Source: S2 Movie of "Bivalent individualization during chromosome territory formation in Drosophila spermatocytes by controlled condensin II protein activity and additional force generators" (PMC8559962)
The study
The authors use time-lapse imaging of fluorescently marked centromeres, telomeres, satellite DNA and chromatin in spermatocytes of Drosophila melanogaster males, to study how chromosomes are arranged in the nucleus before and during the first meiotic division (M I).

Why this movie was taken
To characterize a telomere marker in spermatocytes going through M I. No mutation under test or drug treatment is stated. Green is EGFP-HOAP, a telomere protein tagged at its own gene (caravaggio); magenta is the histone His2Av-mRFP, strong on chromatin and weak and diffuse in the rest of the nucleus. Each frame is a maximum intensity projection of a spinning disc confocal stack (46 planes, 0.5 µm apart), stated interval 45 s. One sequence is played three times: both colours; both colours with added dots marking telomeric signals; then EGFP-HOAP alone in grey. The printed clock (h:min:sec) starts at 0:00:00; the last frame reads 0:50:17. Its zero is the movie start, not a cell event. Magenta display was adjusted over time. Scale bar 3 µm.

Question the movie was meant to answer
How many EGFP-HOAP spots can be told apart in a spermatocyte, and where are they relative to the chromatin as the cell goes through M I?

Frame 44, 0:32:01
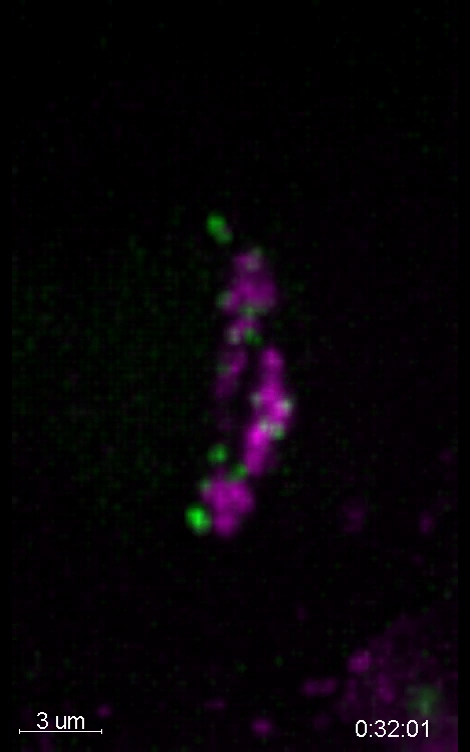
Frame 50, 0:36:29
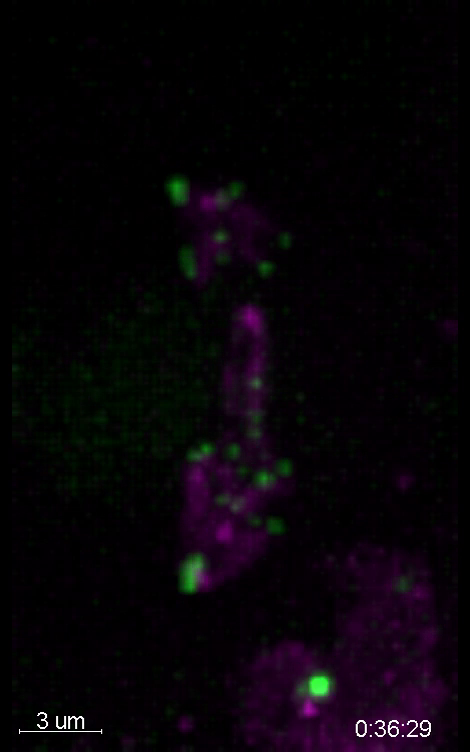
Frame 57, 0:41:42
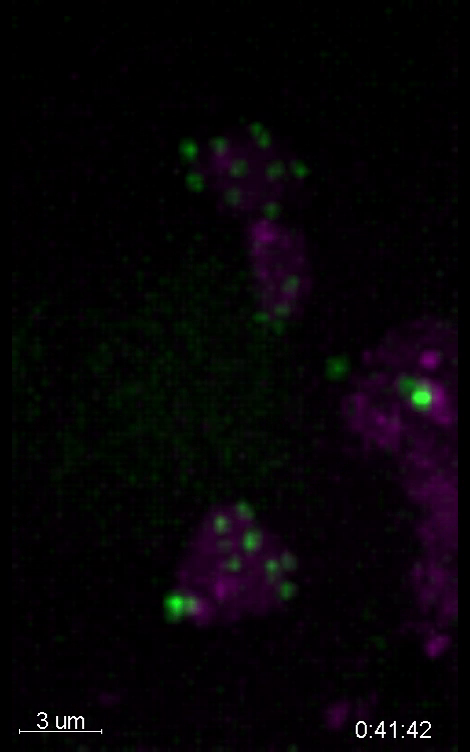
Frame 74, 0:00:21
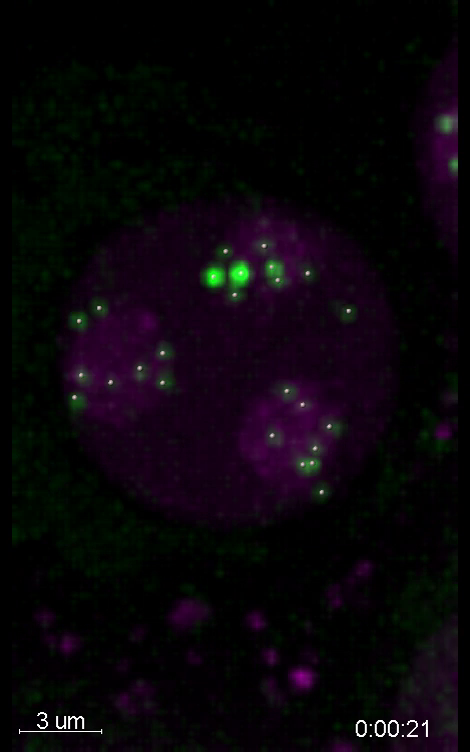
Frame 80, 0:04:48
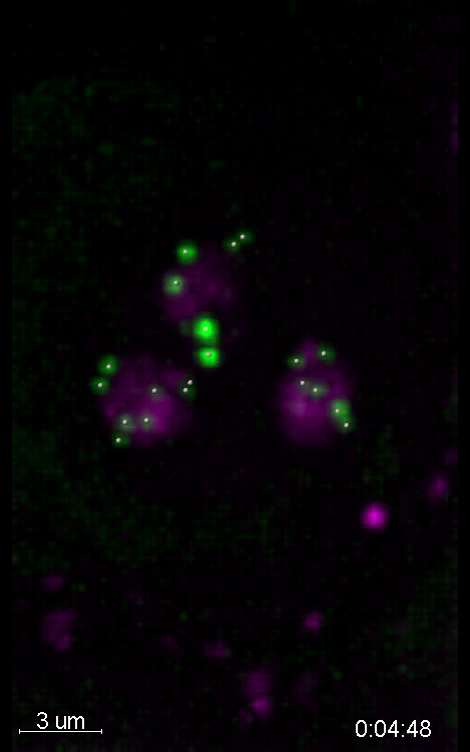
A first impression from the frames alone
One large bivalent separates late: a hairpin-shaped homolog stalls in mid-spindle, then rejoins its own set. Seen: while the other masses are already near the poles (0:32:01), one bivalent still spans the middle, with HOAP-free tips and HOAP at mid-length. Its upper homolog becomes a hairpin, stalls, clears the lower group by 0:37:59 with a faint His2Av thread still trailing at 0:38:43, and touches the upper set by 0:41:42. All four of its visible HOAP spots trail. Inference: conjunction or DNA entanglement was resolved later on this bivalent than on the others, and tension from the spindle eventually freed it. Weak or merotelic attachment of its kinetochore is an alternative. The late rescue without visible loss is notable because flies lack crossovers here, so something else must hold the pair. Only one cell is shown.

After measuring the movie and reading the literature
A late chromosome speeds up when thread fades
In one dividing fly sperm-forming cell, a large chromosome trails its group by about 5 micrometres for about 8 minutes with a faint chromatin thread behind it, and it speeds up in the same 45-second interval in which most of the thread's signal fades.

What could not be tested comes first. A tether would need the thread to be cut, a kinetochore or tubulin marker, and counts in more cells. None is available, and the call budget is spent. The event was counted in 1 of 1 HOAP-labelled cell and in 0 of 4 other movies, only one of them a control.

Seen: one pair is late. It is bi-oriented at onset, with HOAP in the middle and bare tips towards both poles, as for metacentric homologs. The lower homolog soon joins its set. The upper one is a V with a HOAP-free apex towards its own pole and telomeres trailing. The V itself is ordinary anatomy.

The lag is real. Measured from the upper fourth-chromosome spot, the V stays about 5 µm behind for some 8 minutes while the spindle lengthens. From the midpoint it drifts at about 0.1 µm/min over frames 46-54, then moves at about 1.3 µm/min over frames 54-57. Single steps are noisy, and by distance to the upper spot the catch-up begins one frame later.

The thread is real at frames 51-54: 14-18 grey levels against 2-4 in null corridors. At frame 55 it is 4.9. Chromosome brightness is unchanged there. Weak signal above the null maximum remains at frames 55-57, so fading is shown, complete loss is not.

Inferred: that the thread held the chromosome back. The two changes share about one 45-second interval in one cell, which is correlation. The moving chromosome could have broken the thread, or poor attachment could have set the delay. Nothing here separates conjunction protein from tangled DNA. The upper set also trailed an arm until frame 49, so late arms were not confined to this pair.

Counts against a regular event: 0 bridges in 48 control cells of another marker strain and 0 in 14 wild-type squashes. S3 has a mild lag of about 1.6 µm without an evident thread. Mutants show heavier bridges and missegregation. A tag, strain or imaging effect cannot be excluded.

The paper prints this laggard in Fig 2A as its example of trailing telomeres; in the passages read I found no comment on delay or thread. The nearest opened work is PMC7529252, which describes 1-2 minutes of residual linkage before fast separation in controls. What is left as new is one longer example with a visible thread: a new case of a known kind, of modest interest until such laggards are counted in tagged and untagged males.

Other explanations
1. Merotelic or weak kinetochore attachment, thread incidental: about 0.25. For: no centromere or tubulin marker here. Against: apex steadily faces the correct pole; speed change coincides with thread fading. Untested.
2. Ordinary spread in autosome separation and slow arm untangling: about 0.15 as a full account. For: 1-2 min of residual linkage in controls, mild lag in S3, second trailing arm in this cell. Against: about 8 min is longer. Overlaps with the best reading.
3. Phototoxicity, culture, EGFP-HOAP or strain background as the reason the link was there: about 0.25 as a contributor, not exclusive of the others. For: 0 of 48 bridges in the Cid-EGFP control. Against: normal later positions. Untested.
4. The laggard is Y or X: about 0.15 (identity only). For: sex chromosomes lag slightly in controls; Y has two arms. Against: the right mass at f31-43 looks like a large one; HOAP-free tips.
5. Display or projection artefact: below 0.05 for the lag; about 0.1 that the thread's attachment to the lower set is only an overlap in projection.

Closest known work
Nearest opened: PMC7529252 (keyword passages). Control spermatocytes show 1-2 min of slow movement and stretching, taken as residual homolog linkage, then rapid movement once links are severed; sex chromosomes lag slightly; UNO-nc delays autosomes slightly. Same: link, slow phase, fast switch. Left as new: one bivalent only, about 8 min behind its set, a visible thread, in one cell without stated mutation.
PMC2562520 (keyword passages): homolog and heterolog bridges in Cap-H2 mutants; 0 of 14 wild-type squashes bridged; fourth-chromosome threads in 19% of 21 wild-type figures. Differs: fixed, mutant.
PMC8559962 (source): mutant bridges, some resolved in telophase; 0 of 48 controls.
PMC7405647 and PMC10435969 (keyword passages): crane-fly telomere tethers coordinate partner speeds. Similar place; but speed-up there needs severed kinetochore fibres, and tethers are a regular feature. A check also cites histone-positive bridges in Drosophila neuroblasts (Warecki 2023, not opened).
PMC5957430 (keyword passages): univalents inferred merotelic in mnm mutants.
PMC7101234, PMC4207608 (abstracts only): C. elegans lagging X; Top2 in fly oocytes.

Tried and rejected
His2Av share of the laggard (0.52-0.56 of laggard plus upper set) is larger than one autosome should give, and the lower set (378-439) exceeds laggard plus upper set (278-309). Taken at face value this counts against equal segregation, or reflects undercounting in maximum projections and different condensation; not used for identity. Absolute coordinates not used because the field shifts between f56 and f57. Threshold segmentation merged lower set and laggard before f50, so the apex was picked by hand. S3: one mass about 1.6 µm behind its set at f65, level by f70; identity unclear, thread not measured, frames 63/64 and 68/69 repeat. Dropped from the first version: 'tenfold', 'unperturbed', complete thread loss, and the implied late pathway.

